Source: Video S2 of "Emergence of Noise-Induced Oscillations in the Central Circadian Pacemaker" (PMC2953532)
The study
The authors use bioluminescence recording, drug treatments and mathematical modelling to test what loss of the clock gene Bmal1, which encodes a core transcriptional activator, does to PER2 expression in the mouse suprachiasmatic nucleus (SCN), in tissue explants and in single cells.

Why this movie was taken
It is the dissociated-cell part of the single-cell imaging; a separate movie shows SCN explants. SCN neurons from 2–5-day-old Bmal1-/- pups carrying the PER2::LUC reporter were dispersed and kept in culture for 2–7 weeks. The single greyscale panel shows light emitted by PER2::LUC in medium with luciferin; brighter means more PER2::LUC signal. Imaging used a 4x objective and a cooled CCD camera with 2x2 binning, at 36 °C. According to the methods, each image is a 29.8 min exposure, taken every 30 min for 7 days, which fits the 339 frames. No clock or scale bar is visible in the frames supplied. No drug treatment is mentioned for this movie.

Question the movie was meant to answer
How does PER2::LUC signal in individual separated Bmal1-/- SCN neurons behave over several days, and how do the cells compare with one another?

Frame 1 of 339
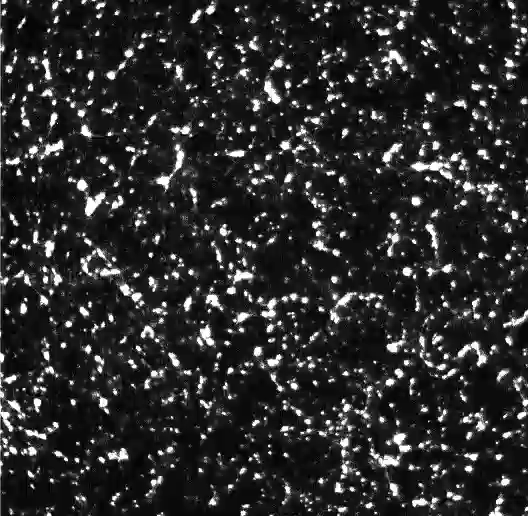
These dispersed SCN neurons still make PER2 without BMAL1: hundreds of separate bodies emit PER2::LUC light in this first half-hour exposure. In wild-type SCN neurons, CLOCK and BMAL1 switch on the Per and Cry genes. PER and CRY proteins build up over hours, enter the nucleus and shut off their own transcription, then are degraded, so the loop restarts about once a day. Because luciferase is fused to PER2, light follows the level of the protein itself. Transcription here probably relies on other inputs to Per2, such as CREB acting at cAMP response elements, or on BMAL2 partnering CLOCK.

Dispersal has broken up the dense SCN network, in which VIP and other signals normally synchronise neighbours. The movie therefore asks what each neuron's PER2 does when both the core activator and most of the coupling are lost.

At this moment PER2 level differs from cell to cell, with faint somata beside intense ones, though the brightest are saturated and cannot be ranked. Many somata lie apart, while others form chains, arcs and clumps, probably where cells regrouped or extended processes during weeks in culture, so some local contact may persist. One exposure cannot separate steady, fluctuating or rhythmic expression.

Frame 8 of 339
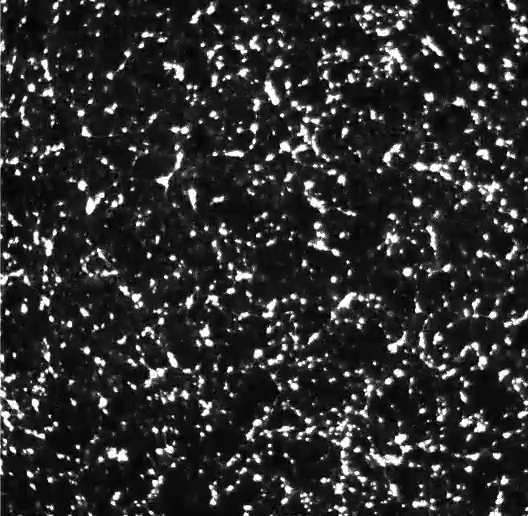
Most neurons that change are now raising PER2, although some lower it, so expression without BMAL1 is not simply a constant leak. Over about 3.5 hours roughly half of the cells that can be followed brighten by more than a tenth and about one in eight dims as much, and light from the whole culture rises slightly. Groups in the lower centre and near the upper right brighten and stay brighter in successive exposures, while a clump near the left edge fades to small points. Cell positions largely hold, so PER2::LUC content, not migration, is the likelier cause.

A rise this quick and this widespread could be a burst of Per2 transcription and translation set off by handling and fresh medium, or luciferin still entering the cells; the movie cannot separate these. The fading clump shows that cells do not all respond alike. There, synthesis has probably dropped below degradation, which in other cells begins with casein kinase 1 phosphorylation and β-TrCP binding.

The interval is far too short to tell a cycle from a transient response.

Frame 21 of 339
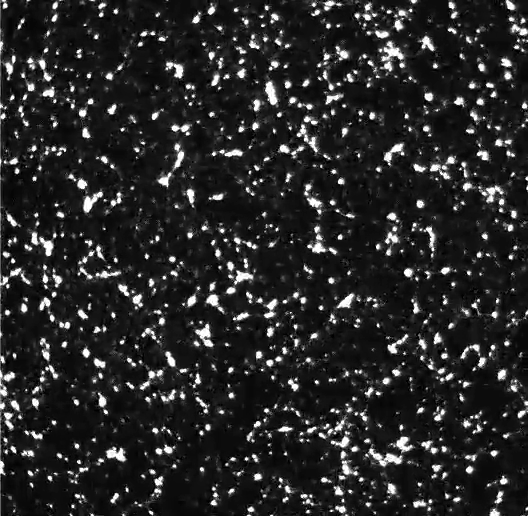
PER2 is now falling across most of the culture over about 6.5 hours, so the cells are moving largely together. Nearly half of the cells that can be followed dim by more than a tenth while about one in nine brightens, and light from the whole culture drops by about an eighth. Along the arcs on the right, the signal shrinks gradually from continuous chains to scattered points, and the lower-centre cells that had brightened earlier also fade, so their rise was transient. A fall over hours fits PER2::LUC degradation outpacing new synthesis, probably after a shared burst of Per2 transcription ended. Cell outlines stay crisp, so loss of focus is an unlikely cause.

Some neurons do not follow: a smaller group left of centre gains signal early in the interval, and a round soma above the fading arcs stays intense, though saturation could hide a decline. A common trigger at the start of the recording, such as medium change acting through cAMP and CREB, would move separated cells together without any coupling between them. One rise and fall cannot establish a rhythm, and luciferin settling could add to it.

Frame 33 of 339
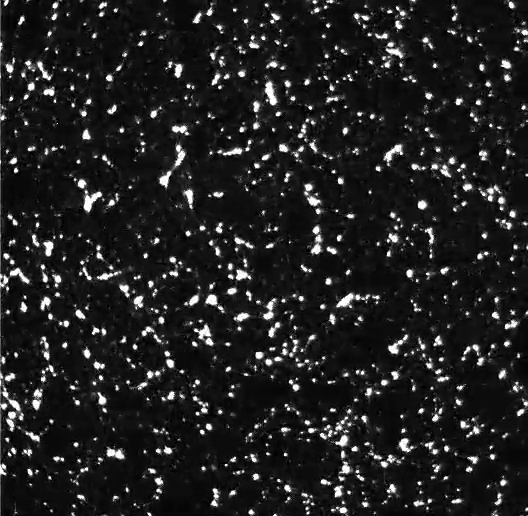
The culture-wide fall in PER2 continues, with about three cells losing signal for every one gaining it over these 6 hours. Light from the whole culture drops by a further sixth, and many somata toward the upper right fade to small points. PER2::LUC degradation is probably still running ahead of synthesis in most neurons after their shared early rise.

A minority depart from the trend. The bright elongated body just right of centre dips over the first 2–3 hours and then recovers, and a cluster below centre gains signal and holds it. The round soma noted earlier remains intense. A dip and recovery within 6 hours is faster than a daily cycle and probably reflects intermittent Per2 synthesis, from random promoter firing or shifting calcium and cAMP input. These exceptions also show that fading luciferin alone cannot explain the decline.

Each neuron therefore seems to add its own fluctuation to a common downward movement. Whether the common part will return, as a cycle would, is open.

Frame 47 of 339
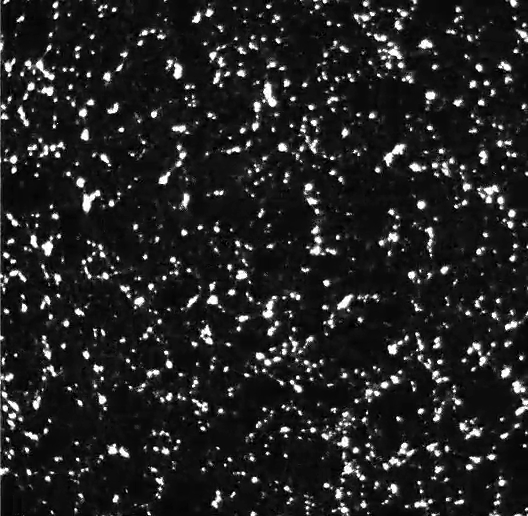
PER2 reaches a low point across the whole culture and then rebounds, so the earlier losses were reversible and not simply cell death or luciferin running out. Light is lowest at about 18 hours, with different regions turning between about 14 and 22 hours, and by 23 hours twice as many cells have risen as have fallen. Somata toward the upper right and right edge that had dimmed regain PER2::LUC, and a row of faint cells near the upper left strengthens step by step.

Fresh Per2 transcription has probably restarted in many cells at nearly the same time. Because dispersal has removed most coupling, a common starting stimulus followed by a common recovery is a simpler explanation than signals passing across the dish, although local synaptic or peptide signals could help neighbours.

Not every cell joins in. The elongated strand left of centre thins to separate beads, through falling PER2 or a change of shape, and the cell just beneath it dims for about 4 hours and then partly recovers. The round soma on the right remains intense. The culture has now risen, fallen and begun to rise again; one repeat is not enough to assign a period.

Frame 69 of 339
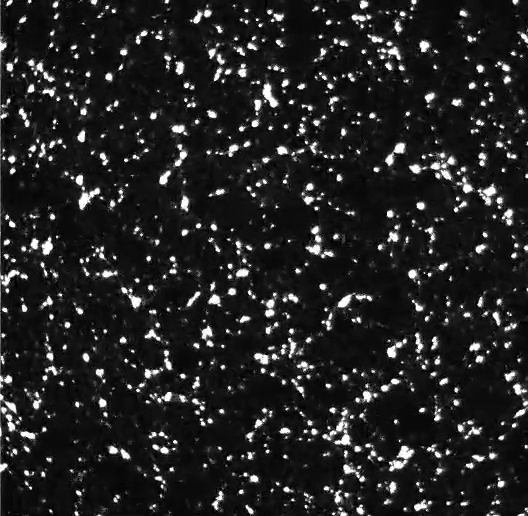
The shared rebound in PER2 crests at about 28 hours and then gives way to diverging behaviour. Light from the whole culture peaks roughly 26 hours after its first maximum but well below it, then eases back. Two crests about a day apart could be one damped turn of a weak oscillation started by the handling, or a response and its overshoot; the movie cannot tell these apart.

By 34 hours neighbours already differ. The chain of somata below the upper right corner gains PER2::LUC in the first 2–4 hours and then stays mostly bright, whereas the curved column of cells lower on the right thins to fewer, fainter points. The round soma between them remains intense. Synthesis probably matches degradation in the upper chain, while degradation prevails in the column.

Some cells are also moving. Near the lower right, a string of separate spots gradually draws into a compact clump, and an elongated body right of centre resolves into two. Cells in long-lived dispersed cultures can slide along processes or regroup, perhaps pulled by neurites and underlying glia. Overlapping light may explain part of the clump's gain, so PER2 changes are most convincing in isolated, stationary somata.

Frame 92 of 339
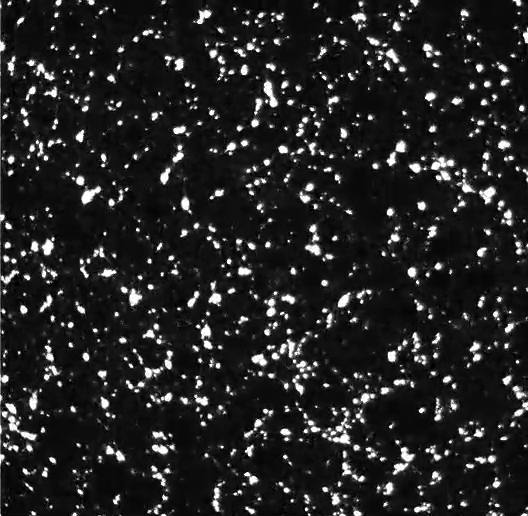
Neurons now set PER2 separately, and the common swing of the first day has faded: over about 11.5 hours the level of the whole culture stays nearly flat while its cells move in opposite directions. The lower-centre column loses PER2::LUC mostly in the first 4–6 hours, its merged signal breaking into separate points. Just above it, a thin, faint body gains signal and stays bright through the last few exposures. Two somata left of the arched cell also strengthen, while the arched cell's arms and the small spots beneath it weaken, although its main body stays intense. Different balances of Per2 synthesis and PER2 degradation probably coexist here, with each cell's promoter responding to its own noise and inputs.

The lower-right clump holds together as two joined bodies, so the cells that gathered there have probably formed a lasting contact. A few small spots beside it lose their links to it. The round soma on the right remains saturated, so high expression persists, but a modest oscillation could be hidden.

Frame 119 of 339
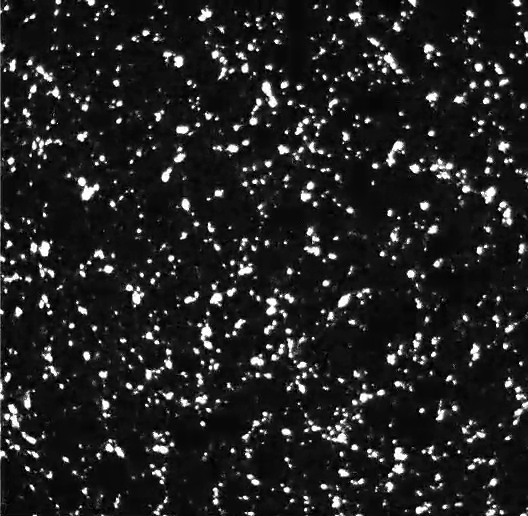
Individual neurons keep renewing or losing PER2 separately as the culture reaches about 59 hours, and no clear new common peak appears a day after the first-day rebound. Over these 13.5 hours, the ring of small cells in the lower left loses PER2::LUC gradually, its left side fading to faint points and its lower arm breaking up. The arc in the lower right also thins. Meanwhile, a small body just below the centre of the dish and cells at the right end of the upper-right chain gain signal, so failing luciferin alone would not explain the losses.

A nearby isolated soma outside the ring stays bright, suggesting that synthesis still balances degradation there, although saturation could hide swings. The ring cells have probably fallen into a low-transcription phase, perhaps through a shared weak input.

An elongated body near the left edge shifts slightly while narrowing, so movement or changing shape may contribute to its apparent loss. Individual rhythms still need measured traces.

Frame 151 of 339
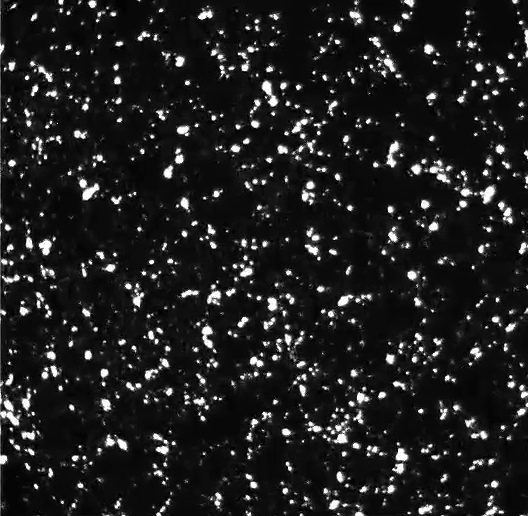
PER2 is still drifting up and down on different timescales in different neurons at about 75 hours, which looks more like noisy expression than a shared clock. In a small cluster in the lower left, one soma gradually strengthens over these 16 hours and a neighbouring spot brightens over roughly the second half. The fairly isolated soma at the top of the curved column on the right also gains PER2::LUC and barely moves, so rising protein explains it better than overlapping light. Meanwhile, the compact group left of centre shrinks, and a patch below it thins to scattered points.

These slow changes contrast with the rises and dips over a few hours seen earlier. Such a spread probably reflects irregular Per2 transcription smoothed by PER2's lifetime. Without BMAL1, PER–CRY repression has lost its main target, so feedback may be too weak to time each cycle precisely, although individual oscillations remain possible. Elongated bodies left of the upper centre and near the lower left edge also shift or change shape, so their brightness is harder to interpret.

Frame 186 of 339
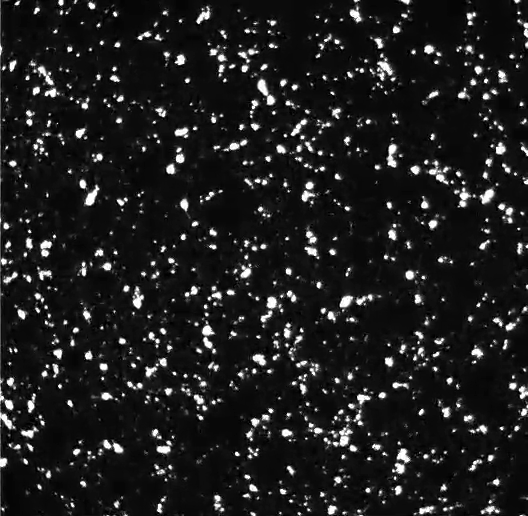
Neurons are still adjusting PER2 separately at about 92 hours, and many are also remodelling their shape. Over these 17.5 hours, the compact group left of centre keeps losing PER2::LUC until only small spots remain, whereas cells in the column near the upper right corner gain signal. Opposite trends on the fourth day argue against a shared phase, and falling luciferin alone would not brighten the column, though losses now outnumber gains across the culture and a slow loss of substrate or of cell health could add to them. Per2 synthesis has probably fallen below degradation in the group and recovered in the column.

Beside the fading group, an elongated body gradually rounds into a compact soma. In the lower left, a bright soma flattens and ends with a thin sideways extension, and one near the upper right stretches into a tailed form. Living cells probably do this by reorganising their cytoskeleton and neurites, although overlapping neighbours could mimic it. The round soma on the right remains intense and nearly stationary.

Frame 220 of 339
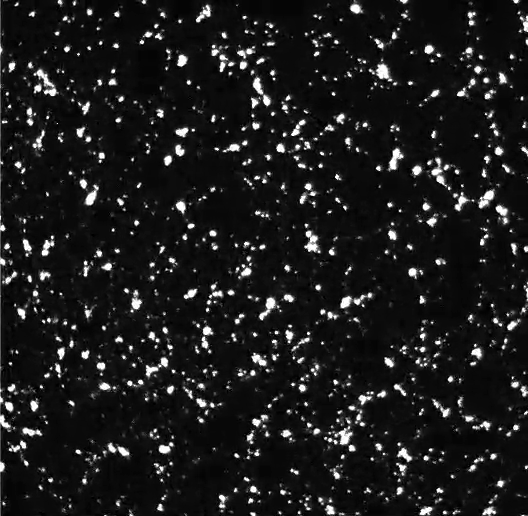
Neurons are still setting PER2 independently at about 110 hours, while some cells pull together or change shape. Over these 17 hours, a pair of somata just above the dish's centre loses PER2::LUC, mostly in the second half, leaving small points where the lower cell had been. The lower-right clump also dwindles gradually. These cells barely shift, so PER2 degradation outpacing synthesis is the likeliest cause, although defocus could contribute.

By contrast, scattered spots left of the upper-right column condense into one compact, bright body. Cells there have probably drawn together, perhaps along neurites, with renewed Per2 synthesis possibly adding signal; overlapping light prevents separating the two. The large two-part body at the upper centre narrows, so its smaller bright area need not mean less PER2.

The round soma on the right remains intense. Losses and gains still share no daily phase by eye, which fits irregular expression but does not exclude individual rhythms.

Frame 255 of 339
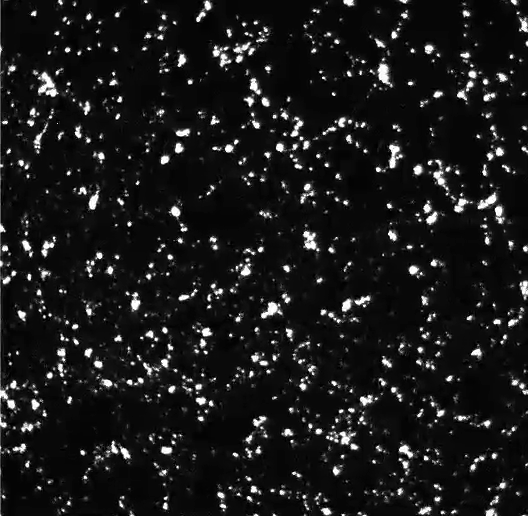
PER2 still rises in some neurons and falls in others at about 127 hours, alongside slow reshaping of cells. Over these 17.5 hours, the spot beside the bright elongated body left of centre gradually fades to small points while that body stays intense. A row of small cells below centre-left also loses PER2::LUC, mainly in the second half, and breaks into faint dots. Degradation has probably outpaced synthesis in these cells, though defocus could add to the loss. In the upper-centre group, several somata strengthen, but they also draw closer, so overlapping light may contribute to that gain.

Near the dimming row, a compact body stretches into a thin, curved form within roughly the first half and then thins further. Its cytoskeleton is probably reorganising as it spreads along a process, so its reduced bright area need not mean less PER2.

The round soma on the right remains intense. Five days in, expression persists with no common daily phase visible by eye, so individual periodicity still needs measured traces.

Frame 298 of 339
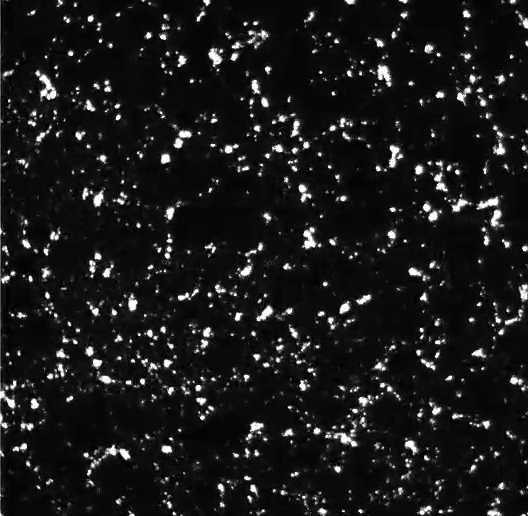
PER2 follows slow, one-way trends in several neurons across nearly a full circadian day, rather than rising and returning. Over these 21.5 hours, the arc of small cells in the lower left gains PER2::LUC step by step, turning from faint scattered points into a continuous curve. Meanwhile, the thin strand near the upper left edge fades and shortens, mostly in the first half. Synthesis has probably outpaced degradation in the arc and fallen behind in the strand, although shape change may add to both. Such drifts fit weakly timed, noisy Per2 expression, but slower or faster individual cycles remain possible.

Cells also keep remodelling. Below a bright soma left of centre, spots line up into a straight vertical string, probably along a neurite or as migrating small cells. In the upper-centre group, several spots condense into one body, so overlapping light may raise its signal. The long-intense round soma on the right has now stretched sideways, showing that it is not fixed in form. At about 148 hours, no shared phase is visible.

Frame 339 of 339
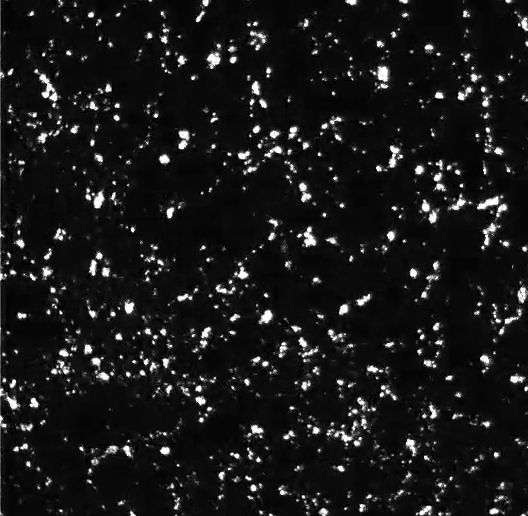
PER2 in these neurons is still being made and lost cell by cell at the end of the week, about 169 hours in, with no shared daily phase visible. Over these 20.5 hours the lower-left arc loses PER2::LUC gradually, thinning to a broken curve, so its rise reversed within about a day. Per2 synthesis has probably dropped in the arc, although cell movement may contribute. Meanwhile, an isolated soma above the left of centre stays bright, so substrate remains available.

Contacts also keep rearranging. The vertical string left of centre holds for about 7 hours, then scatters into faint spots, while cells near the dish's centre form a thin diagonal chain, probably along a neurite. The right-hand soma that had stretched sideways is compact again.

Across seven days, expression without BMAL1 persists in hundreds of cells. Most neurons shared one rise, fall and partial rebound in the first 30 hours; after about two days, cells far apart no longer changed together. Noisy promoter activity with little coupling probably explains the later behaviour. The bright area of the culture roughly halves by the end, through falling PER2, luciferin loss or dying cells, which this reporter cannot separate. Saturation of the bright somata hides their swings, so weak individual rhythms cannot be excluded.

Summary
SCN neurons normally time PER2 with a delayed feedback loop: CLOCK–BMAL1 drives Per and Cry transcription, PER–CRY represses it, and degradation releases the block. These neurons lack BMAL1 and, once dispersed, most network coupling, yet hundreds still made PER2::LUC throughout about 169 hours. Other inputs, perhaps CREB or BMAL2, probably sustain Per2 transcription.

The first day was largely shared. Light from the culture rose to a maximum at about 3 hours, fell by nearly a third to a low at about 18 hours, and partly rebounded by about 28 hours, in every region of the dish. A common stimulus at the start, such as handling and fresh medium, probably set this off. The common swing then faded. From about two days onward PER2::LUC rose and fell cell by cell, some changes taking a few hours and others most of a day, and distant cells no longer changed together. Irregular synthesis set against hours-long degradation probably explains this. Losses slowly outnumbered gains, so the bright area of the culture roughly halved by the end. Cells also moved, rounded up or regrouped, so some apparent gains and losses reflect overlapping light.

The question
The movie answers this mostly. PER2::LUC persists for a week without BMAL1 and fluctuates in individual cells, but the traces that could be followed show no circadian peak in common, only slow, irregular variation. Cells differ in level, timing and speed of change. After an initial shared transient, the correlation between distant cells drops from about 0.16 in the first 28 hours to nothing after 48 hours; close neighbours keep only a weak one.

The companion movie of Bmal1-/- explants shows what the intact network adds. There PER2::LUC swings strongly all week, the two halves of the SCN rise and fall almost identically, and peaks come 16–25 hours apart, so the tissue is coordinated but irregular. The dispersed cells start with a similar shared swing but do not sustain it. Coupling therefore probably gathers noisy cells into large, variable tissue-level oscillations. Other authors likewise describe unstable PER2 oscillations in some Bmal1-/- slices but not in dispersed cells, and found stochastic PER2 and calcium fluctuations in slice neurons (PMC5562299).

The movie cannot exclude weak rhythms in single cells, because most somata saturate and many move, and neither movie includes wild-type cells.

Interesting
1. The culture reorganises. Many cells form strands and arcs in frame 1, but by frame 339 they sit in tighter clusters and thin chains with larger dark gaps. Cells may be drawn together by neurites or glia, or some may have gone dim or died. I am fairly sure of the rearrangement, unsure of its cause. Phase contrast, a constitutive nuclear marker and a death dye would separate these.

2. Separated neurons without BMAL1 share one rise, fall and rebound, with crests about 26 hours apart. Handling and fresh medium may have induced Per2 together through cAMP and CREB, and the rebound may be one turn of a heavily damped loop that needs no BMAL1. I am confident that the swing is real and shared, since outlines stay sharp and cells recover, but unsure of its cause; luciferin equilibration could contribute to the first rise and fall. Changing medium mid-recording, with and without CREB-pathway inhibition, beside a constitutive luciferase control, would test it.

3. Close neighbours keep a slight tendency to change together after the first day. Residual synaptic or peptide signalling could cause this. Confidence is low, because movement and scattered light mimic it. Repeating the distance comparison with unsaturated images, with tetrodotoxin or VIP-receptor blockade, would test it.

